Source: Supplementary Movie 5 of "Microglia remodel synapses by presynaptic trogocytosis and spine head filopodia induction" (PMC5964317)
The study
The authors examine how microglia interact with synapses in the developing mouse hippocampus, using fixed tissue, electron microscopy and live light sheet imaging of cultured hippocampal slices.

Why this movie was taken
It is part of the live imaging of microglia with presynaptic structures. Organotypic slices were cut at postnatal day 4 from Thy1::EGFP; Cx3cr1::CreER; RC::LSL-tdTomato mice and filmed in the CA1 stratum radiatum after 10-19 days in culture. No gene is knocked out here. Microglia carry cytoplasmic tdTomato (red). CA3 neurons were infected with AAV-Syn::iRFP, so cytoplasmic iRFP marks their axons and boutons (Schaffer collaterals), apparently the cyan colour here. The GFP of sparse neurons is not evidently shown. Single panel, 59 frames, with no printed clock or scale bar in the frames seen. The methods give 1 frame per 90 s for this type of imaging, but the interval of this file is not stated. Whether it shows one optical plane or a projection is also not stated; images were deconvolved and drift-corrected.

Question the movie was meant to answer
How do the microglia and the labelled presynaptic material behave relative to each other over time?

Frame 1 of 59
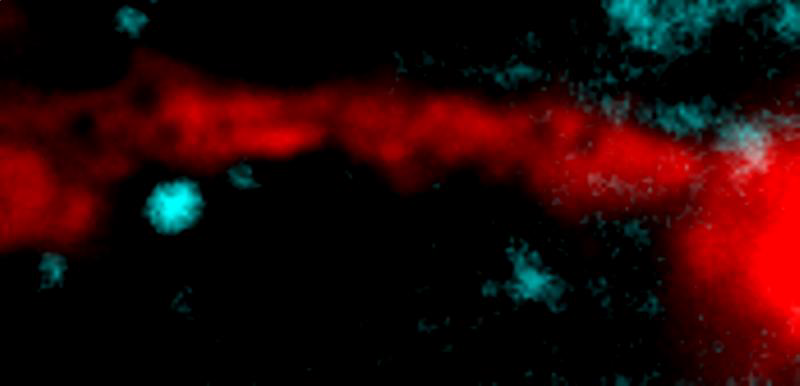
A microglial cell lies among the Schaffer collaterals of the CA1 stratum radiatum. Cytoplasmic tdTomato fills a thick process running from a very bright, swollen region, probably the cell body, toward a second mass of microglial cytoplasm that could be a branch or a neighbouring cell. Around it, iRFP made by infected CA3 neurons marks parts of their axons; the compact spots are probably boutons, the presynaptic swellings that release glutamate onto CA1 dendrites. Uninfected axons and the postsynaptic spines are invisible here, so the apparently empty space is really dense neuropil.

In other work, microglia continually extend and retract processes by remodelling actin, touch synapses, and can take up neuronal material into phagosomes and lysosomes. The movie can test whether this cell merely touches presynaptic material, displaces it or internalises some of it.

At the start, the brightest iRFP body, rounded and compact, sits beside the process but outside its tdTomato outline, with a smaller, dimmer fragment closer to the membrane. Neither is visibly engulfed. Small tdTomato-poor pockets in the process could be vacuoles or gaps between folds. Some iRFP already overlaps the microglia near the presumed soma, but one frame cannot separate ingested cargo from axons above or below, or from background.

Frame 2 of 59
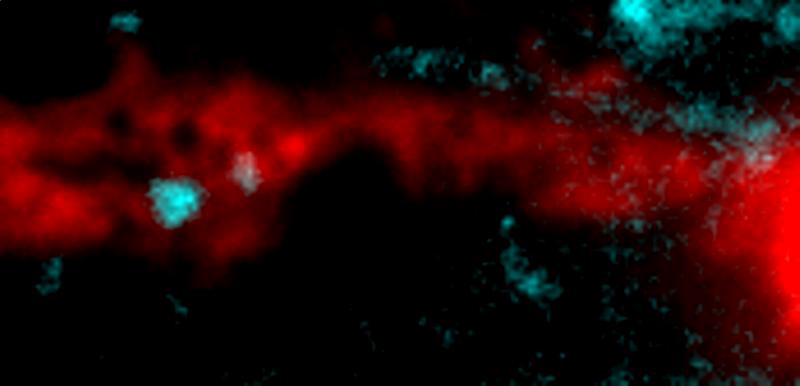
The microglial cell has spread a broad, thin sheet of cytoplasm around the brightest iRFP body within a single frame interval. Dim tdTomato now fills the previously empty neuropil on its far side and joins the process to the second microglial mass, so the two are probably parts of one cell. The iRFP body and its smaller neighbour barely moved, so the microglia came to the presynaptic material rather than pulling it in. Such rapid, local spreading probably reflects actin polymerisation pushing the membrane forward, as in a lamellipodium or an early phagocytic cup.

The smaller fragment now overlaps tdTomato, while the larger one is ringed by it but keeps a strong iRFP core. That fits partial wrapping, but a sheet passing above or below would look similar, so uptake is not established. The fragments' iRFP persists, giving no sign of digestion yet.

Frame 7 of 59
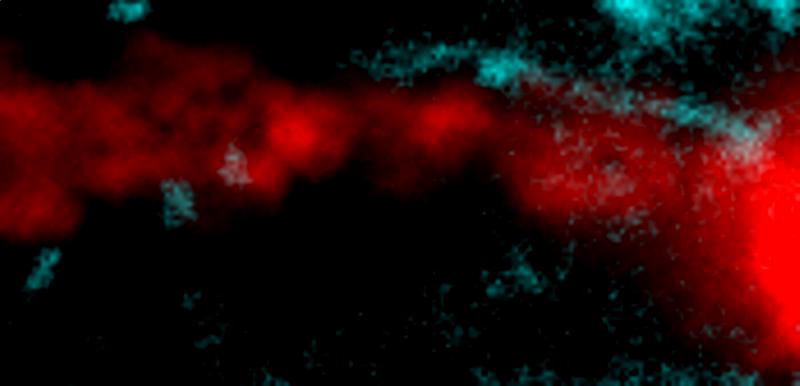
The microglia withdraws the sheet it had spread around the larger iRFP body within about one frame, so that contact was a brief probe and not a phagocytic cup that closed. The body is left in a notch at the process margin, and the membrane then advances and touches its edge again, while cytoplasm gathers into brighter lumps along the process. Such quick reversals probably reflect local actin assembly and collapse. The tdTomato-poor pockets also come and go, which fits shifting folds or short-lived vacuoles better than stable phagosomes.

Both iRFP bodies hold their places, so they are probably still anchored in the neuropil, perhaps as boutons. The smaller one brightens to match its neighbour and then fades, and by now both are dim. The axon strand above keeps its signal, which argues against general bleaching. Still, a rise followed by a fall points to movement through the focal depth more than to digestion, and no uptake is shown.

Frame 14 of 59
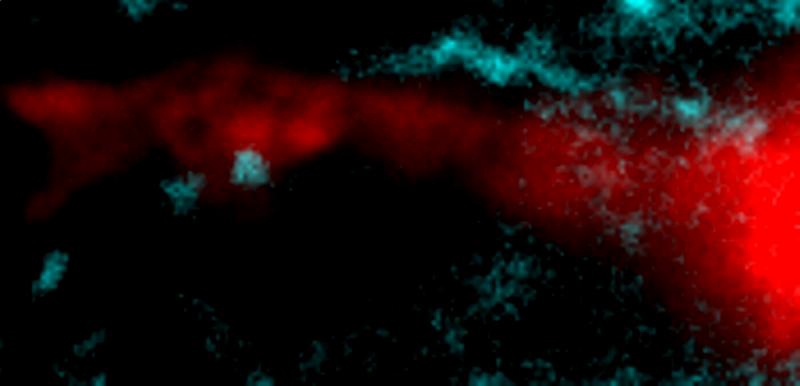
The microglia is pulling back the far end of its process. The broad mass beyond the two iRFP bodies thins over several frames, and its edge hollows into a concave, two-pointed tip with empty neuropil behind it. This ending supports that mass having been the process's own expanded head, not a neighbouring cell. The concave edge between two points suggests membrane shrinking between points still held by adhesion, though part of the head may have left the focal depth. Nearer the soma, the narrow neck between cytoplasmic lumps fills out, so cytoplasm is probably being redistributed along the process.

The presynaptic bodies do not follow the retreating tip. They dim further, then both recover and peak together just before now, which argues against digestion as the cause of the earlier fading and favours focus changes or cytoplasmic iRFP moving within the axon. The smaller still overlaps the microglial margin and the larger lies at its edge: sustained contact, without evident removal.

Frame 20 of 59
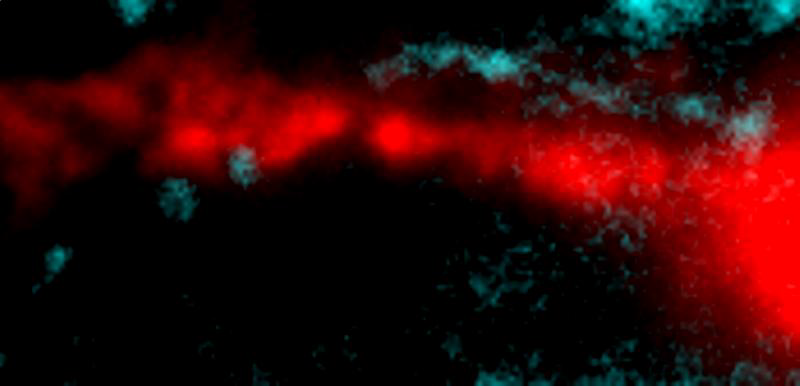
The microglia reverses its retreat: after the far tip shrinks to a thin strand, the head spreads again within about one frame and sends out a lower lobe, which changes shape repeatedly. The withdrawal noted earlier was therefore one phase of probing, not loss of the branch. Towards the end, tdTomato gathers into bright lumps along a narrower shaft, which probably reflects contraction and cytoplasm flowing along the process, although parts of it moving into focus could add to the brightening.

Both presynaptic bodies almost vanish for a single frame, then return at nearly the same places with their iRFP restored. Digestion cannot explain that recovery. Because the axon strand and a more distant body stay visible, a brief local displacement in depth is plausible, perhaps from the moving microglia nudging the neuropil; a focus change affecting only some depths would look alike. The smaller body still sits at the microglial margin, with cytoplasm bunched on either side, while the larger stays just outside. Contact continues without demonstrated uptake.

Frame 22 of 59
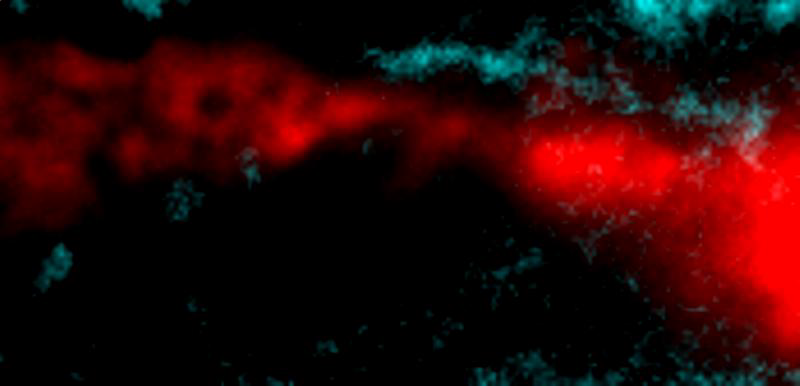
The microglia flips its process head from retraction to spreading within two frames. The far end first withdraws and cytoplasm gathers in a compact head; then the head fans out again as a broad, dim sheet with a lower lobe. The bright lumps seen earlier along the shaft disperse as the neck dims, while cytoplasm nearer the soma brightens and a short side protrusion appears from the neck. This fits tdTomato-filled cytoplasm being redistributed while actin remodels the edge, though movement in depth could contribute.

A round, tdTomato-poor pocket persists in the head over the last two frames. It could be a vacuole or macropinosome, or a hole in the sheet, but it contains no visible iRFP, so it is not evidence of presynaptic cargo.

The smaller presynaptic body is compact over the microglial margin, then fades to fragments; the larger dims too, although it lies outside the cell. Their shared fading, while a more distant body brightens, again favours local focus changes over digestion.

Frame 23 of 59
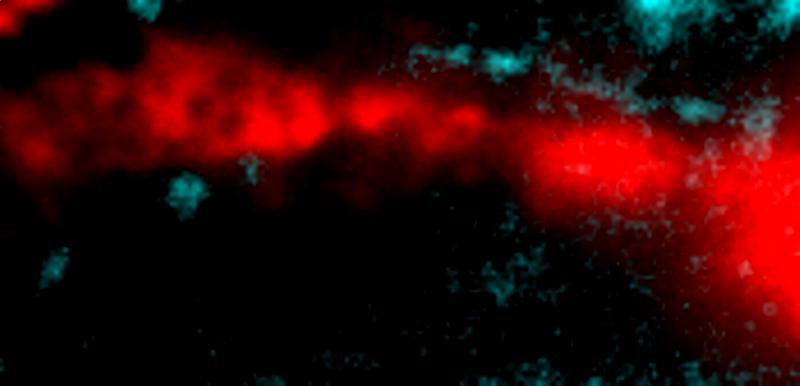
The microglia draws cytoplasm back into the process head, ending the latest spread after about one frame. The broad lower lobe at the far end has largely withdrawn, while tdTomato brightens in the head and in lumps along the neck. That pattern fits actomyosin contraction concentrating cytoplasm, although the process moving into focus would add to it. The cell is still probing elsewhere: a faint new lobe extends just beside the smaller presynaptic body, and the neck's side protrusion has become a dim fringe. Separate microglial material also appears beyond the head, either another branch or a neighbouring cell.

The single round pocket has given way to at least two smaller ones, none holding visible iRFP. Such rapid rearrangement favours membrane folds or short-lived vacuoles over a stable phagosome.

The larger presynaptic body regains a compact, strong iRFP signal in place, just outside the microglia, so its fading was not digestion. The smaller stays dim at the margin, still touched but not visibly internalised; their signals are therefore not changing entirely together.

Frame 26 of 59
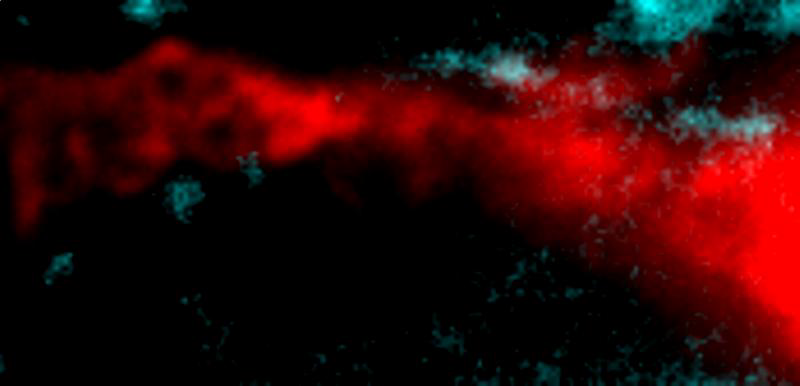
The microglia surges over the smaller presynaptic body and then backs off without taking it away. A dense lump of cytoplasm first pushes across the body's edge; over the next frame the body's iRFP strengthens within the overlap, and by now the margin has drawn back and left it partly exposed in nearly the same place. This transient covering fits a touch-and-release probe better than completed engulfment, although overlap in depth could look similar. The larger body breaks up and dims while a faint lobe reaches its edge, then recovers.

The far head meanwhile narrows to a pointed end and refans within one frame as a thin, perforated sheet, while cytoplasm bunches toward the neck. Closer to the soma, the process fills out and a dim extension now overlaps the axon strand, so probing is not confined to the head.

One tdTomato-poor pocket persists in the upper head for three frames, making a vacuole there more plausible than I suggested, but it holds no visible iRFP.

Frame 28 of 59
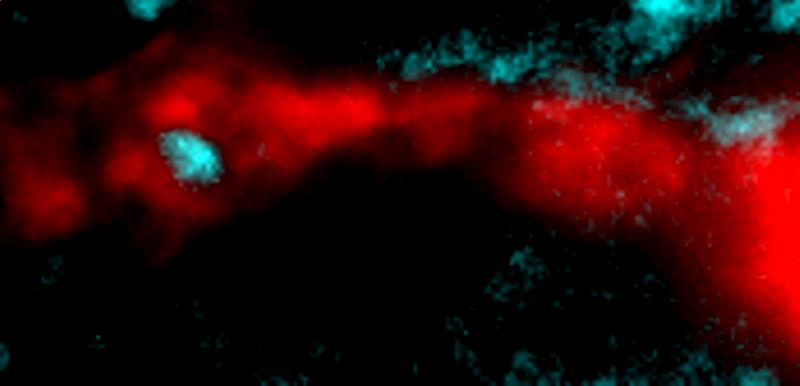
The microglia now holds a bright presynaptic body inside its process head, the strongest sign of uptake so far. One frame ago the larger body sat just outside a dim, smooth head. Within one frame interval the head thickens into lumps, sends a lobe below and surrounds an iRFP body lying about one width further in, while the larger body's own place is left empty. More distant iRFP bodies hold still, so drift is excluded, and the simplest reading is actin-driven wrapping and inward pulling of that body.

The cargo excludes tdTomato, which is about half as strong there as in the surrounding rim, as expected for a forming phagosome or a deep, still open cup. Its total iRFP is about nine times that of the larger body one frame earlier. Compression or merger with the small, nearly vanished body cannot supply that much. The signal is close to what the larger body showed at the start of the movie, so that body may have been pulled into better focus; alternatively, cargo already inside the microglia moved into focus while the outside body left it. The moment of capture is therefore inferred, and sealing and severance remain unproven.

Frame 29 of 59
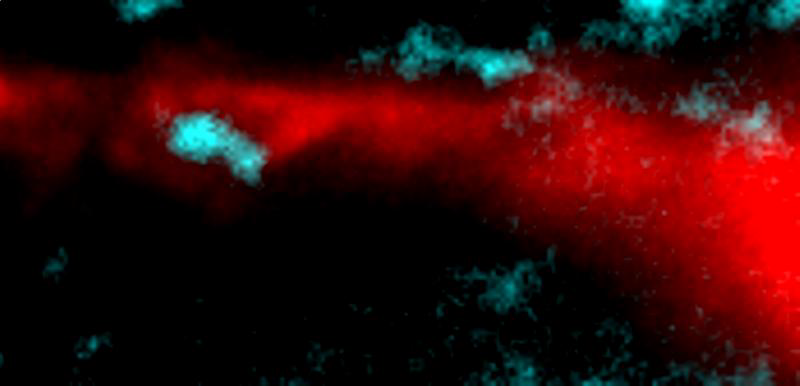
The microglia keeps hold of the presynaptic body while pulling back the far part of its head, and the body moves deeper into the process. This step runs mostly across the process, from its lower margin toward its axis, with little progress toward the soma, so it is closer to ingestion than to transport. The dense lumps that surrounded the cargo have thinned to a dim rim, especially below and beyond it, while cytoplasm remains concentrated in the shaft on the somal side. More distant iRFP bodies barely move, so this second inward step supports capture, probably with actomyosin pulling.

The iRFP is no longer a compact oval: it is brighter and two-lobed, with a narrower tail extending toward the soma along the lower margin of the process. The tail lies where the smaller body has been all along, so it is probably that body, visible again and joined or simply adjacent; axonal material stretched by traction could look the same. A focus change could add to the brightening, but the strong iRFP gives no sign of digestion. Because the tail lies in only faint tdTomato, an open cup remains possible; a sealed phagosome is still unproven.

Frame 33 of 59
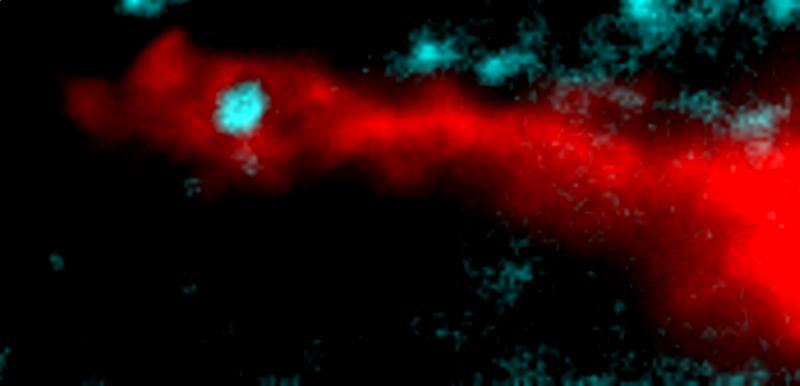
The microglia now carries the presynaptic body as rounded cargo inside its process, which makes a phagosome much more likely. The head refills around the body, and cytoplasm surrounds it through both the spreading and the later withdrawal of the far end. The body first sinks further toward the process axis, drifts somaward, jumps by roughly two thirds of its own width in one frame, then slips slightly back and across the process, while iRFP structures outside the cell hold position. Motor-driven transport or contraction of the head could produce this stop-and-go movement.

The smaller, dim iRFP fragment stays almost where it has been since the start as the cargo moves past it, so it is probably a separate body, still anchored, and not axon stretched behind the cargo. tdTomato overlaps the fragment but is about half as strong in the cargo as around it, as expected for a membrane-bound compartment.

The site of the captured body stays empty of iRFP until a faint speck appears there now. That could be a remnant of the bouton left in the neuropil.

The cargo's persistent iRFP shows no clear digestion. Membrane sealing and a thin, unseen axonal link remain unresolved.

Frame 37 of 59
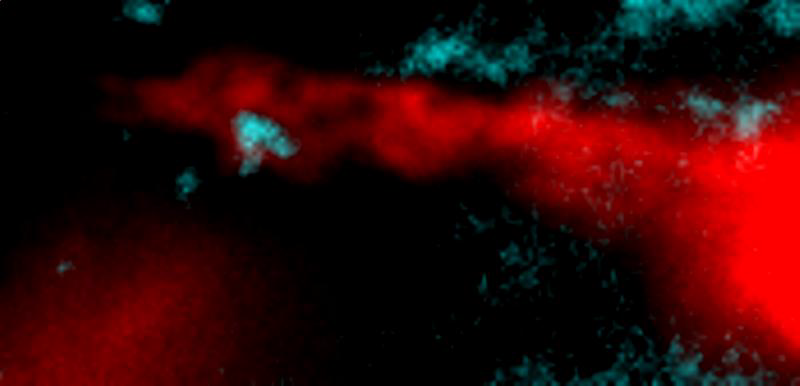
The microglia still holds the presynaptic cargo, while a second iRFP body builds up at the very place the cargo was taken from. The faint speck seen there grows within three frames into a compact body just outside the margin, which the withdrawing head leaves untouched. A partly eaten bouton whose remainder stayed on its axon would look like this, which favours partial uptake, or trogocytosis. The uneaten bouton simply returning to focus would look the same, and would mean that the cargo came from elsewhere.

The cargo itself drifts a little somaward and toward the lower margin, staying compact until it abruptly spreads into a bent, two-limbed shape. One limb meets the small anchored fragment, which vanishes for a frame but otherwise returns near its old place. The two could be joined by an axonal thread; squeezing of a soft phagosome, or chance alignment in depth, could look the same. The tdTomato rim below the cargo is thin now, so an open cup remains possible.

The head narrows to a slender tip, and its iRFP-free pockets keep rearranging. Cargo iRFP dips and only partly recovers, which focus could explain as well as digestion.

A broad, diffuse tdTomato region appears beyond the head within two frames, probably another microglial cell or branch outside the focal depth.

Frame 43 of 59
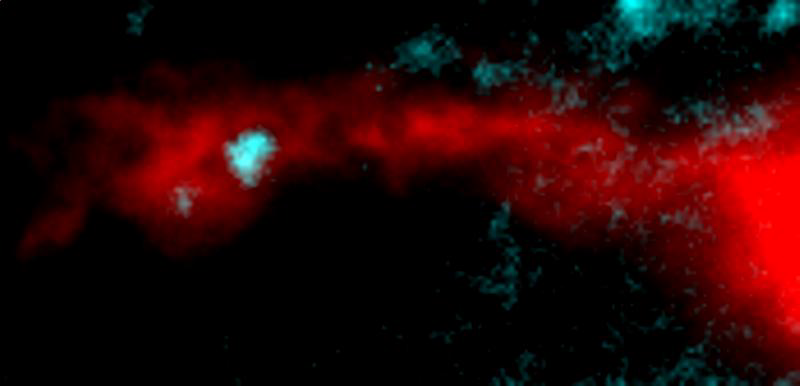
The presynaptic cargo moves toward the soma and then, within one frame, a single bright body is back near its starting place. The cargo stays compact at first, then moves away from the small fragment, which holds its place at the lower margin. A thin iRFP strand briefly joins them, the gap widens over the next frame, and now one bright body sits beside the fragment's site. An elastic axonal thread pulling the cargo back would fit. However, both pieces dim as they separate, and the reunited body holds about three times their combined iRFP, so rejoining alone cannot explain it: part of the material must have left and re-entered the focal depth. The recoil, and so the tether, is therefore only suggestive. The recovery also argues against digestion.

The head meanwhile refans from a slender tip, and its lower lobe now covers the outer presynaptic body previously left untouched. That body's iRFP overlaps tdTomato without a clear pocket, so this is contact or overlap in depth, not shown uptake. The diffuse region beyond the head vanishes; a compact lobe then appears there and thins into a strand reaching toward the head, possibly the cell's own distal branch.

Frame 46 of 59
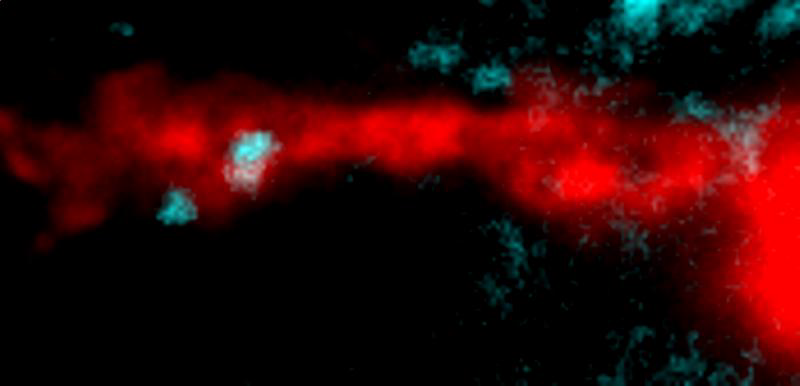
The microglia lets go of the outer presynaptic body but keeps its cargo. Within one frame the lower lobe withdraws, leaving that body just outside the margin in nearly the same place, with its iRFP stronger than when covered. The overlap was therefore another touch-and-release probe or a passing sheet, and the recovery rules out digestion.

The cargo makes no net progress toward the soma. It stretches into an elongated shape, tilts, and now shows two parts: an upper one that largely excludes tdTomato and a paler lower one overlapping it. The small fragment overlapped tdTomato in the same way, so the lower part is probably that fragment still touching or joined to the cargo. A soft phagosome deforming as the head moves, or tdTomato sliding over part of it, remains possible. Sealing is still unproven.

The head meanwhile narrows and then refans with new distal lobes, while tdTomato concentrates along the shaft and in lumps near the soma, probably from cytoplasm flowing or contracting there.

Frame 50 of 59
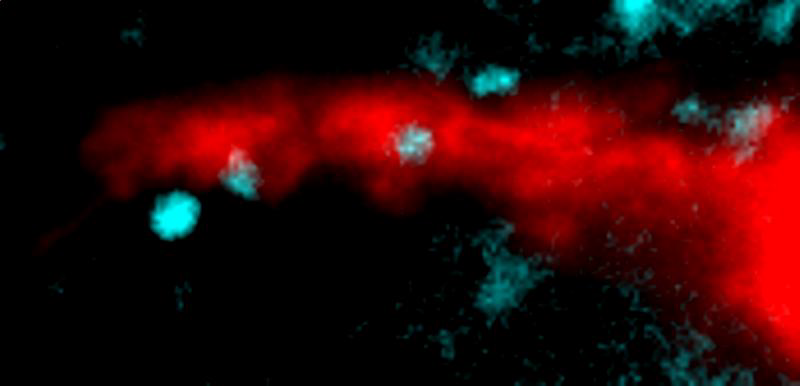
The microglia separates its cargo from the small anchored fragment and carries it off toward the soma. The joined pair first stretches along the process, then parts into two bodies: the lower one stays at the margin, and the upper one moves somaward, slowly and then by about three of its own widths in the last frame interval. It now sits rounded within the shaft, with no visible iRFP thread behind it, so a detached phagosome is plausible. Because the lower fragment has occupied the same place as a distinct body since the beginning, this parting need not be a bouton cut in two; two neighbours that had been touching would look alike.

Microtubule motors or cytoplasm flow could drive the jump. The jump is long for one interval, and tdTomato is only about a quarter weaker in the body than around it, a shallower pocket than the cargo had earlier, so another iRFP body coming into focus as the cargo left it remains possible.

The distal lobes meanwhile withdraw, leaving a thin trailing strand. The outer bouton-like body stays outside and brightens nearly threefold in one frame, but iRFP in the axon strand and a distant patch rises as much, so the cause is probably focus or signal level across the field and not local accumulation.

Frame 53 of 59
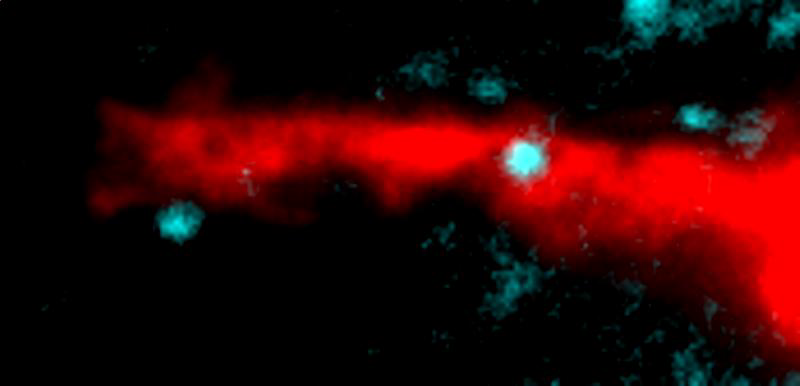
The microglia keeps carrying an iRFP-filled body toward the soma, well beyond where its cargo was captured. The body first pauses, widening and slipping back slightly, then advances about one of its own widths and more than one and a half in the last interval. iRFP structures outside the cell barely shift, so neither drift nor bulk tissue movement explains the transport. This establishes that presynaptic material is moving within, or very closely along, the process. It does not by itself prove that this is the body captured earlier, because the long jump just before was not followed in between; continuity is the simplest reading.

The body shows no visible tether or snap-back and rounds up, so a detached phagosome is probable. Microtubule motors could drive the runs. tdTomato also condenses along the shaft just behind and ahead of the cargo, so contraction or cytoplasmic flow may help. Its total iRFP more than doubles, which compaction alone would not produce, so it has probably moved into better focus; there is no sign of digestion.

The fragment left behind nearly disappears in the last frame, as the outer body dims in place. Because it has vanished and returned before, this does not show a second uptake.

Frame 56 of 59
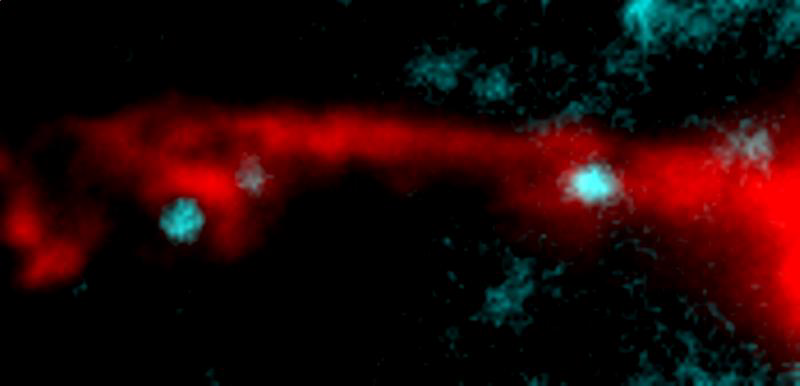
The microglia keeps moving its presynaptic cargo toward the soma while its process head spreads the opposite way. The cargo barely advances at first, runs by about its own width in one frame interval, then slows again, now within the broad base of the process. Movement in opposite directions argues against one bulk flow of cytoplasm. The dense tdTomato behind the cargo is still there during the run and thins only in the next frame, so it neither drives nor excludes the run. Microtubule motors remain the likelier cause: in macrophages, large phagosomes are carried persistently toward the nucleus, largely by dynein (PMC5719076). Which motor would do so here is a guess, since resting microglia nucleate microtubules at Golgi outposts along their processes (PMC13137944).

The cargo is slightly elongated just before the run and stays so, as a soft phagosome under drag might. tdTomato is hardly weaker in it than around it now, probably because the thick process base lies above and below. Its strong iRFP shows no digestion yet.

The small fragment reappears in its old place over the microglial margin, so its disappearance was not a second uptake. The refanning head now curves around one side of the outer presynaptic body, which stays put: renewed contact, possibly an early cup, but not engulfment.

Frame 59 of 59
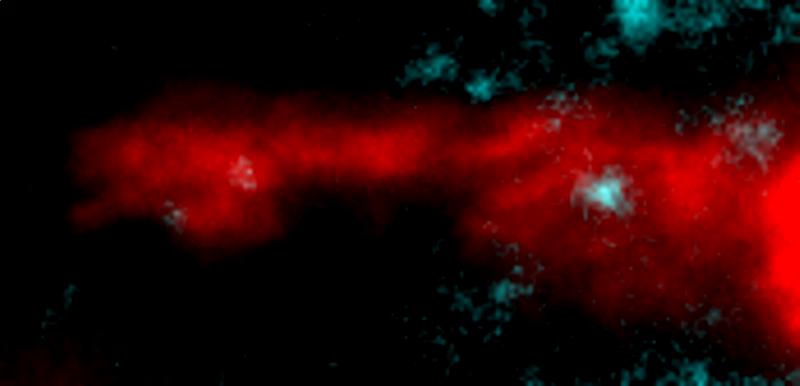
The microglia has parked its presynaptic cargo in the broad base of the process, near the presumed soma. After the earlier runs, the cargo only wavers and ends less than one of its own widths from where it was, probably because its motors have paused or disengaged. Its iRFP dims, spreads into an irregular shape, then partly re-concentrates. Early digestion is possible, but a depth change or deformation fits the partial recovery equally well. Cytoplasm fans out around it as a broad, dim sheet, so remodelling now includes the process base.

At the far end, looped distal lobes withdraw and the head fills into a blunt mass. It covers the outer presynaptic body, whose iRFP falls sharply within one frame and stays low, but the body keeps its place without a clear pocket, so a second uptake is not shown. The small fragment also stays put.

The movie thus ends with probable partial uptake and somaward transport of one presynaptic piece, among many reversible contacts; membrane sealing and degradation remain unproven.

